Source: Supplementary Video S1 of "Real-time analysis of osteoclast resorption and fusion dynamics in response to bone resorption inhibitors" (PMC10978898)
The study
The authors film human osteoclasts, differentiated from blood CD14+ monocytes, on slices of bovine cortical bone, and test two inhibitors of the collagenase cathepsin K: T06 (tanshinone IIA sulfonate, ectosteric, blocks collagen degradation) and odanacatib (active-site inhibitor).

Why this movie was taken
It shows osteoclasts treated with 200 nM T06, roughly its IC50, in two examples; no untreated control is mentioned for this file. Green is F-actin in the living osteoclasts (SiR-actin), including the actin ring of the sealing zone when present. Red is rhodamine-labelled collagen of the bone surface; black areas within the red are where the labelled surface has been removed. Confocal imaging, 10x objective, about 20 µm optical depth, focus initially set on the bone surface. Recordings in the study ran 72 h with an image every 7 or about 21 min; which interval applies here, and how much of the 72 h is shown, is not stated. The file opens with a text card; image panels sit on a black background. No clock or scale bar is visible in the frames checked.

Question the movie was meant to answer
How do osteoclasts behave and excavate the bone surface over time at this T06 dose, and what are the size and outline of the excavations?

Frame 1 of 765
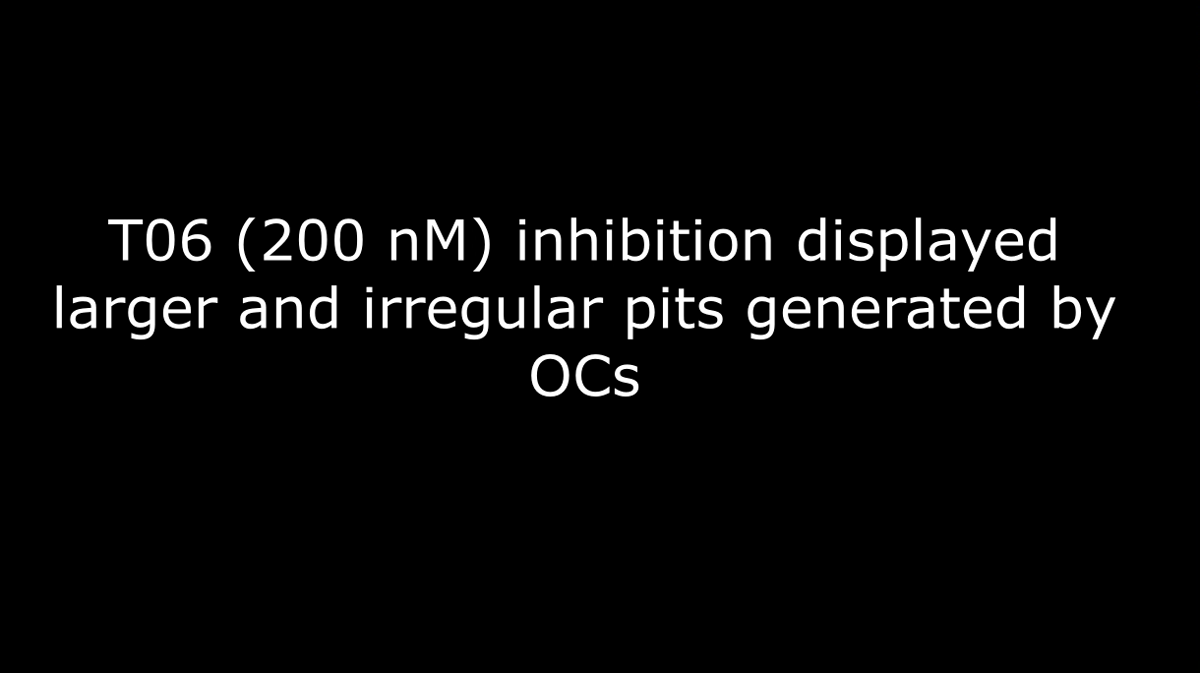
Osteoclasts are multinucleate cells formed by fusion of monocyte-lineage precursors, here human CD14+ monocytes, and they are specialised to dissolve bone. On bone, a resorbing osteoclast packs F-actin-rich podosomes into a ring, the sealing zone, which encloses a compartment beneath the cell. Across the ruffled border inside that ring, it pumps protons and chloride to dissolve mineral and secretes cathepsin K to cut the exposed collagen. From other work, the balance between the two steps shapes the cavity: when collagen removal lags behind demineralisation, osteoclasts tend to stop and leave shallow round pits, whereas when it keeps pace they can move sideways while resorbing and carve long trenches.

T06 shifts that balance by binding cathepsin K away from its active site and hindering collagen breakdown. At about its IC50, collagenolysis should be weakened rather than abolished, so some excavation is expected. SiR-actin will report the cells and their rings, and loss of rhodamine-collagen will report where labelled surface has been removed, though not how deep the cavity goes.

No osteoclast or bone is visible yet, so their starting state is unknown. The opening card states the authors' conclusion, "larger and irregular pits"; irregularity can be judged here, but "larger" needs a comparison this file may not supply.

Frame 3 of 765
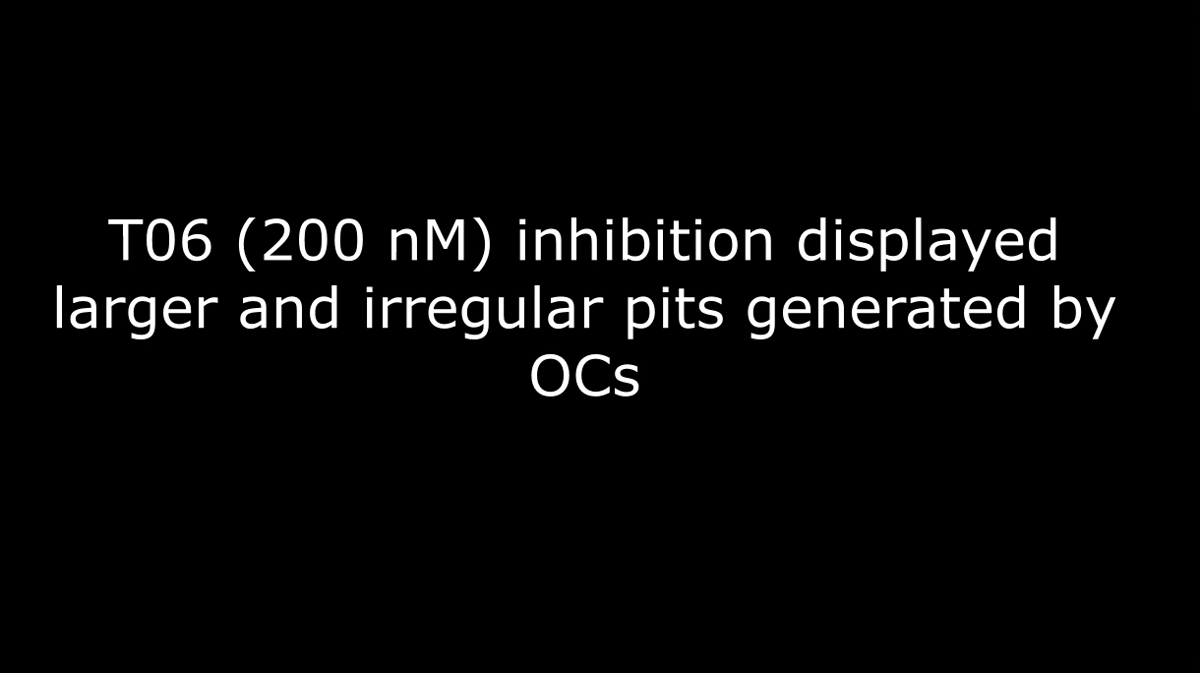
The osteoclasts and the bone are still out of view: the title card persists unchanged, so this interval says nothing about how the cells respond to T06, and no time in the experiment can be assigned to it. Whether the osteoclasts have already assembled sealing zones, or already removed some labelled collagen, remains open until the first image of the bone surface. That starting state matters, because any excavation present at the outset would have to be separated from what the cells remove during the recording.

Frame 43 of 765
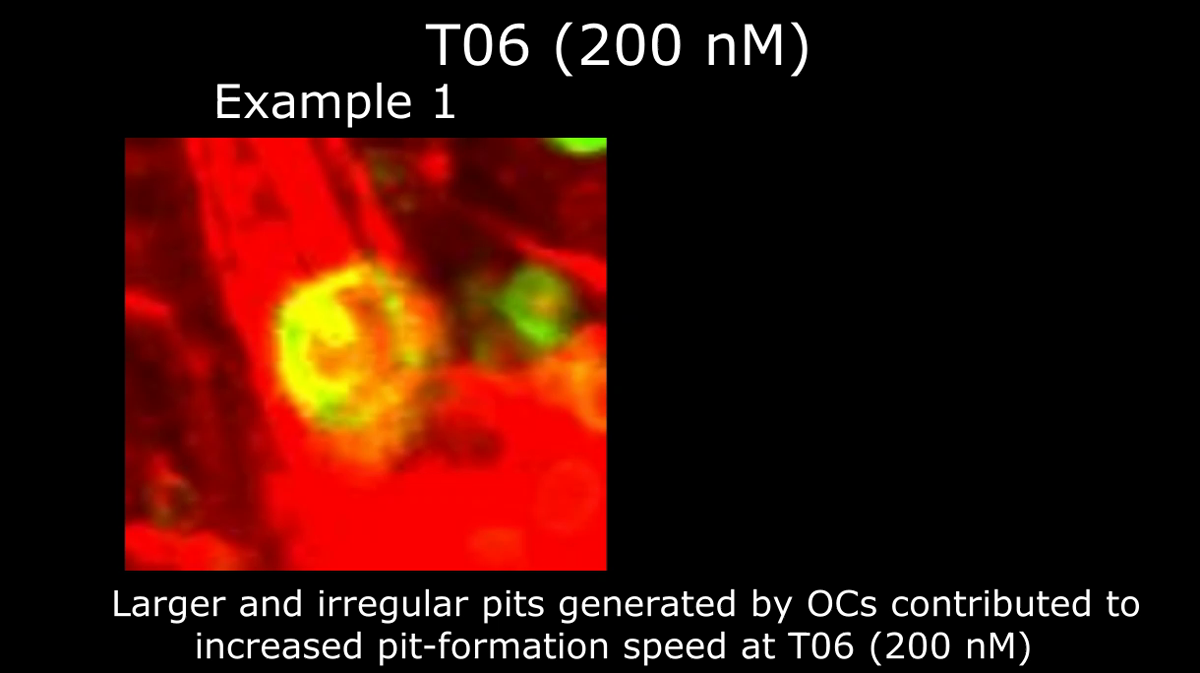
The first osteoclast in view has concentrated F-actin into a thick, nearly closed rim around an actin-poorer interior, which suggests that a sealing zone is present or assembling. The rim is much stronger on one side and patchy on the other, so the seal may be incomplete, although at this focal depth cortical actin could contribute. Rhodamine-collagen still shows through the interior, so this cell has not visibly cleared the labelled surface beneath it; acid release could already have begun, because mineral loss is not reported here.

A small collagen-poor patch beside the cell could be an earlier excavation or a surface defect. The long, straight-edged dark areas look more like uneven or poorly labelled bone than pits, so they are poor evidence of resorption. A smaller, rounder actin-positive cell nearby may be a precursor or a small osteoclast; nuclei are unlabelled.

The new caption adds a claim of faster pit formation, which also needs an untreated comparison.

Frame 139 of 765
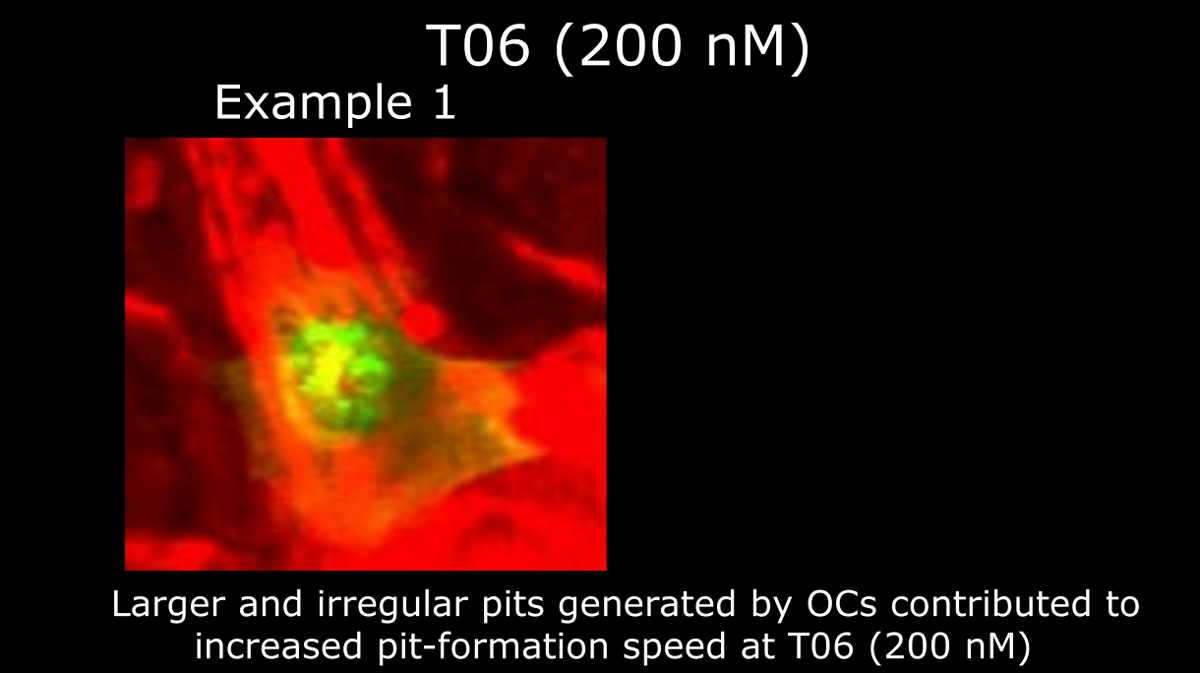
The osteoclast has gone from a rounded cell to a spread, adherent one and has begun to resorb. It first sent out pointed extensions with concave edges between them, as expected of a cell pulling between adhesion sites. Collagen loss started in this phase: a dark notch opened under the cell, where the band ends meet the long collagen band, and deepened while collagen under the rest of the cell stayed bright. Some of the early rim may therefore already have sealed against bone.

A clearer oval actin ring then appeared well inside the cell margin, as expected of a sealing zone, with a thin sheet of cytoplasm around it. Collagen now dimmed quickly across this site, leaving a brighter core, while actin built up inside and the ring narrowed to a compact, patchy cluster. In other time-lapse work, actin appearing inside the ring together with collagen loss marks a forming ruffled border (PMC5482982), so active resorption is the likeliest reading. The old collagen-poor patch lies beside the newly dimmed area, not within it.

Several small rounded cells came close, and one touched the margin. None visibly merged before they left view.

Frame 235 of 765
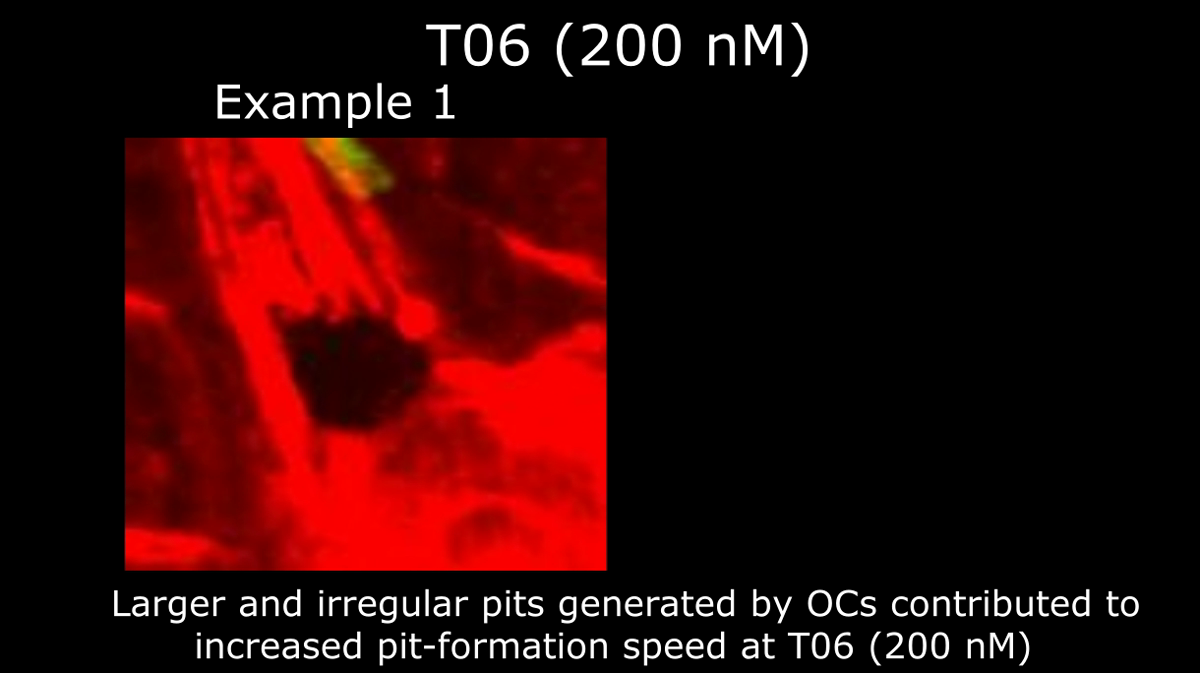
The osteoclast has finished one round of resorption and moved off, leaving a discrete pit. It first drew in its thin cytoplasmic sheet while F-actin filled a compact, rounded area, probably the ruffled border. The collagen signal still mixed with actin at the centre gave way to nearly pure actin signal, so most of the labelled collagen was lost before the cell left. The central actin then shrank to a small spot, as if the ruffled border were being withdrawn. The cell elongated and migrated away quickly along the collagen bands, trailing a thin process across the cavity, as expected when the rear is pulled free.

Collagen removal clearly continued under T06, but no cleared track follows the departing cell: this was a pit episode, not a trench. The pit is compact, with a fringed margin where collagen bands end, and the old collagen-poor patch remains outside it. Its outline stays stable without the cell, tying excavation to the osteoclast's presence. Uneven collagen digestion could explain the fringe, but gaps between the bands were visible before the pit opened, so local bone structure probably contributes. The actin-positive fragment at the edge may be the same cell.

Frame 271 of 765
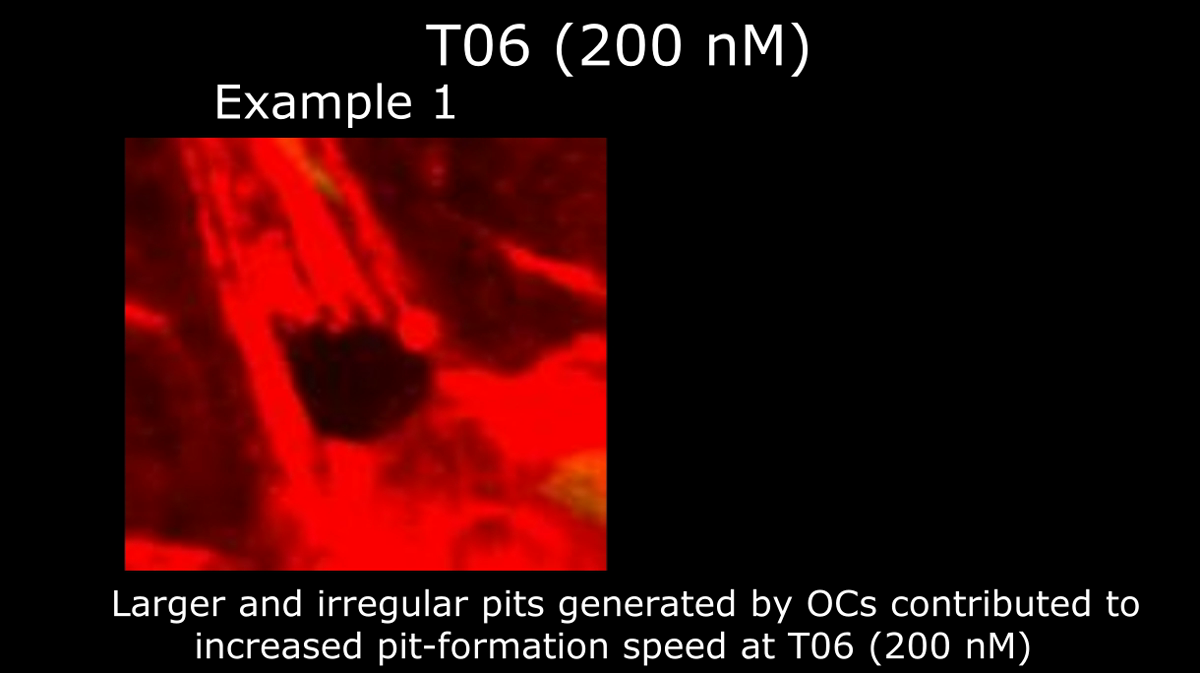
The pit now persists as a record of finished resorption, while actin-positive cells pass over or beside it without settling. The fragment at the edge leaves, then a cell appears briefly at another edge of the field. Two rounded bodies and a fainter actin-positive patch next visit the pit's fringed margin and soon disappear. No visitor assembles a clear actin ring, and the pit keeps its size and outline, so brief contact without a stable sealing zone removes no detectable collagen here.

The rounded visitors have actin-rich centres surrounded by strong rhodamine signal. They may be motile cells carrying labelled collagen taken up during resorption; osteoclasts are known to endocytose matrix fragments. Label stuck to the cell surface would look similar, and their lineage is unmarked. The rhodamine-rich bead at the pit margin stays after they leave, so it is probably attached material or debris.

At the end, one faint cell sits away from the pit and a thin actin-positive process lies among the collagen bands, neither of them excavating.

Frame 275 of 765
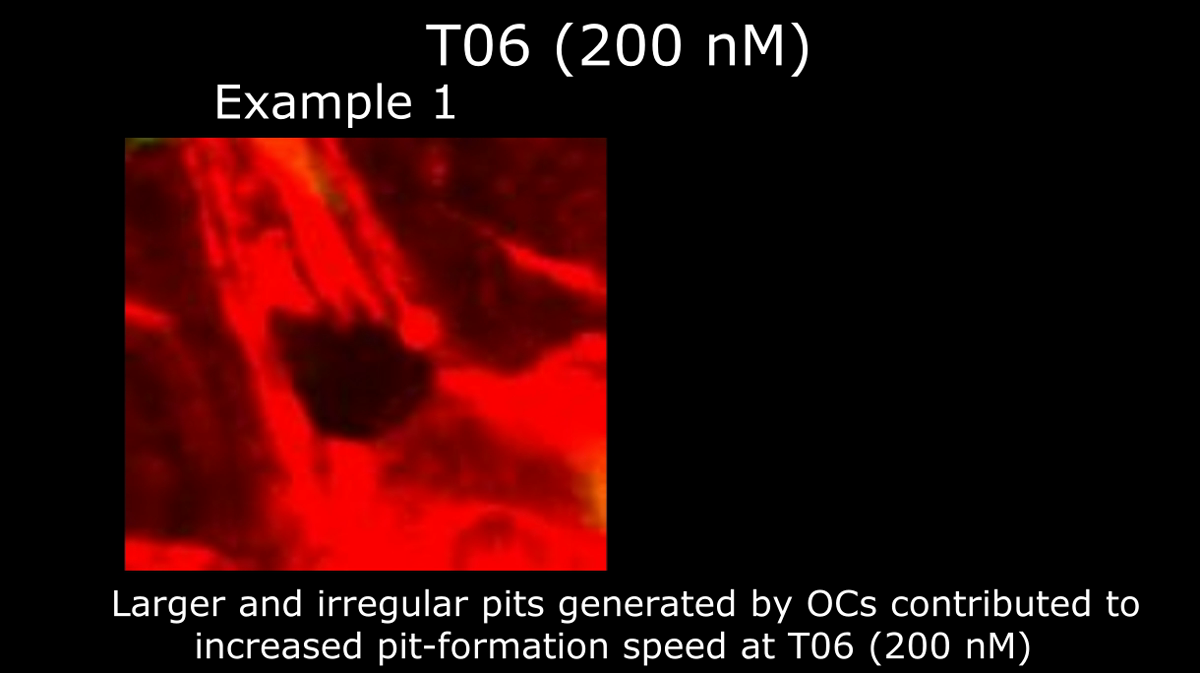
The surrounding osteoclast-lineage cells keep moving without starting a new resorption site in view. The actin-positive cell away from the pit quickly draws back until only a narrow strip remains at the edge of the field, another sliver of actin signal enters at the opposite corner, and the faint process among the collagen bands stays where it was. None of them shows an actin ring, so this looks like migration rather than excavation.

The pit largely keeps its form, but its corner beside the long collagen band now reaches slightly further and the fringe there is less toothed. No actin-rich cell covers that corner, so active resorption is a weak explanation. Partly digested fibres could have loosened or retracted, or residual protease could have acted on them. A small focus change is at least as likely, since collagen contrast also shifts away from the pit. Only persistence of the new outline would support real collagen loss.

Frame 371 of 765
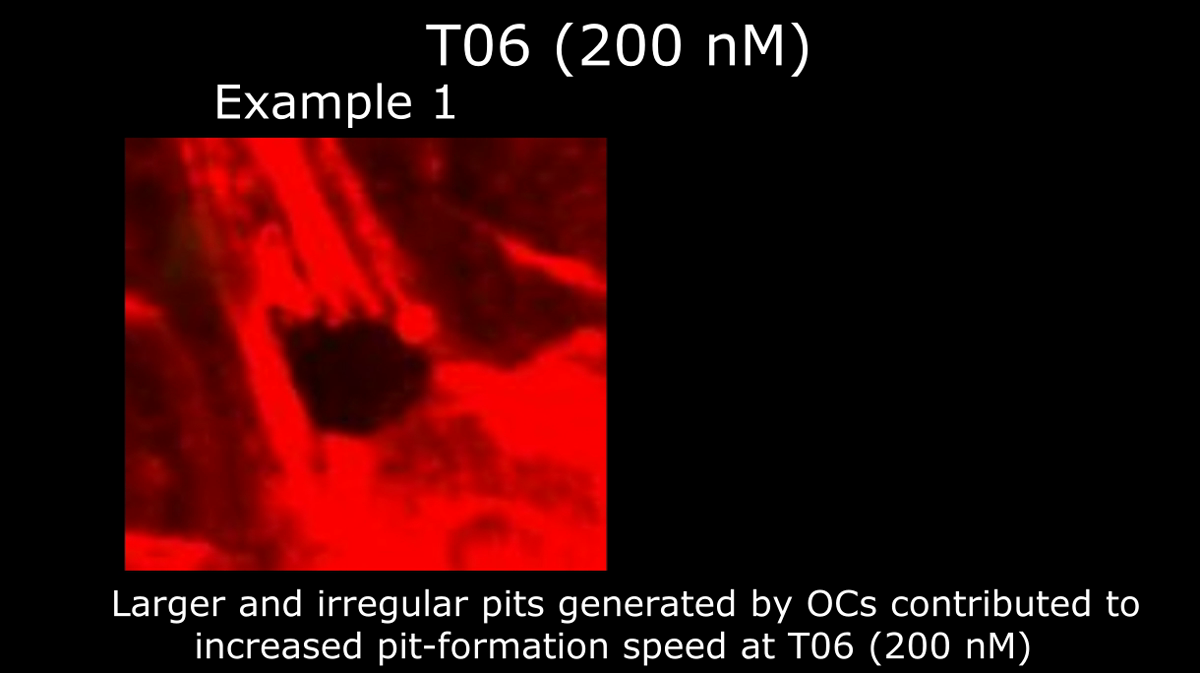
The bone is in a non-resorbing interval: the finished pit attracts no new osteoclast, and its collagen boundary holds while cells come and go. The actin-positive process among the collagen bands is lost early, and the cell at the edge of the field lingers briefly before leaving too. Much later a faint actin-positive patch enters and appears at successive positions along the far side of the long collagen band, bypassing the pit. This is probably one motile cell, dim because it is thin or slightly above focus. It shows no actin ring and leaves no cleared track.

The extended corner seen in the last note did not persist: the fringe is toothed again and the corner has narrowed, which favours a focus change over residual proteolysis. The lasting irregularity therefore lies where the collagen bands end at the pit. With no osteoclast sealed there, the pit neither widens nor lengthens into a trench, so this site's visible excavation remains a single episode.

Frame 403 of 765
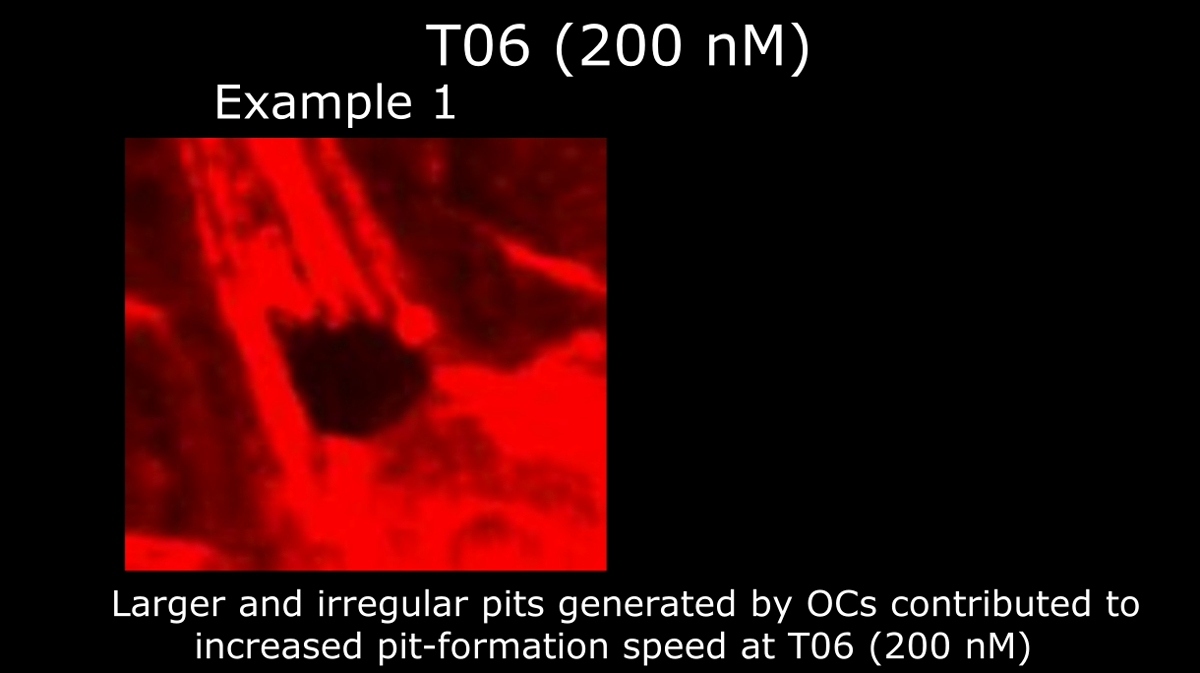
The last visiting cell leaves, and this patch of bone is now without any detectable osteoclast. The faint actin-positive cell moves down the far side of the long collagen band, away from the pit, and is gone early in the interval, having either left the field or risen out of focus. It forms no actin ring and leaves the collagen it crossed unchanged.

With no cell present, the pit keeps its size, its toothed margin along the cut collagen bands and its narrow corner. This works as a small internal control: protease left behind after the osteoclast departed is not visibly digesting the edge, and the labelled surface is not simply shedding. Removal here therefore probably needs a sealed cell that keeps supplying acid and cathepsin K. The rhodamine-rich bead also stays put, which fits attached material. This quiet period cannot show whether T06 made the osteoclast stop or leave.

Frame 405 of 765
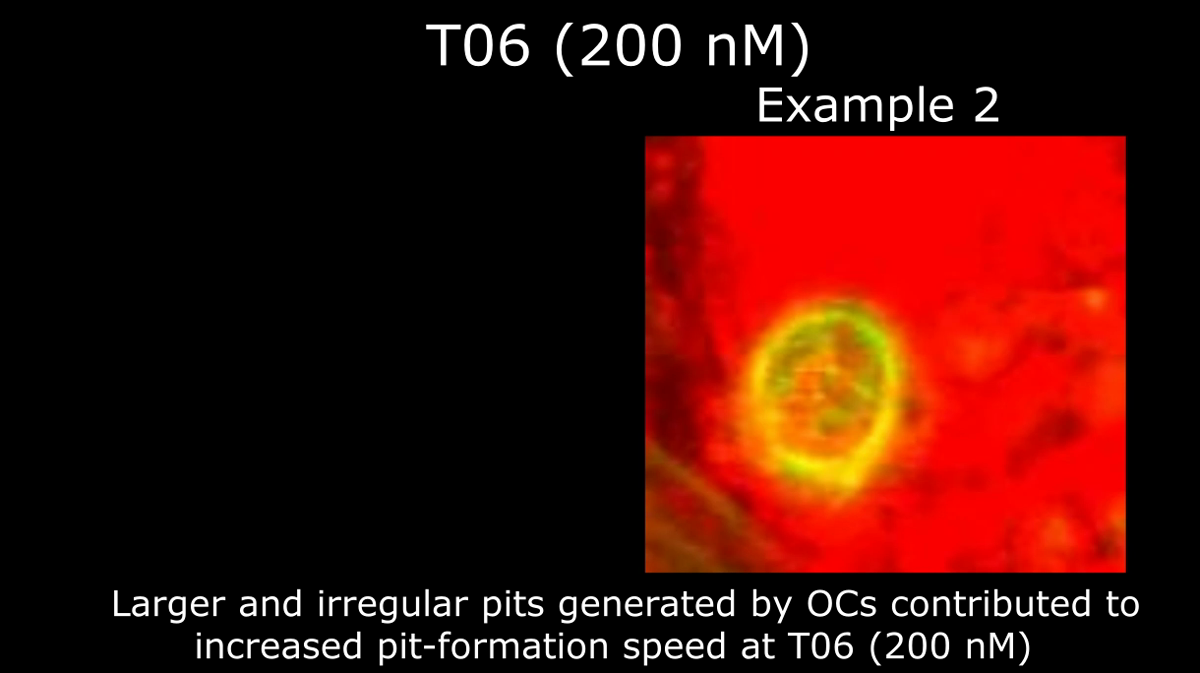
The movie moves to a second bone site, where an osteoclast is already in a resorbing arrangement, so this is a new cell rather than a later stage of the first. Its F-actin forms a continuous oval ring with only a narrow, weak actin fringe outside, as expected of a closed sealing zone. This ring is more complete than any in the first example, though it varies in strength around its circumference.

Inside the ring, rhodamine-collagen is patchy: it is weaker toward one end and in a few central spots, but still strong toward the other. Collagen removal has probably begun unevenly, which could foreshadow an irregular pit. Overlying actin or cytoplasm, or uneven label, could also produce this mixture, and no clean cavity is exposed. The dark patches elsewhere on the bone lack actin rings and serve as a baseline, not as new excavation. Because the ring is already assembled, its onset cannot be timed.

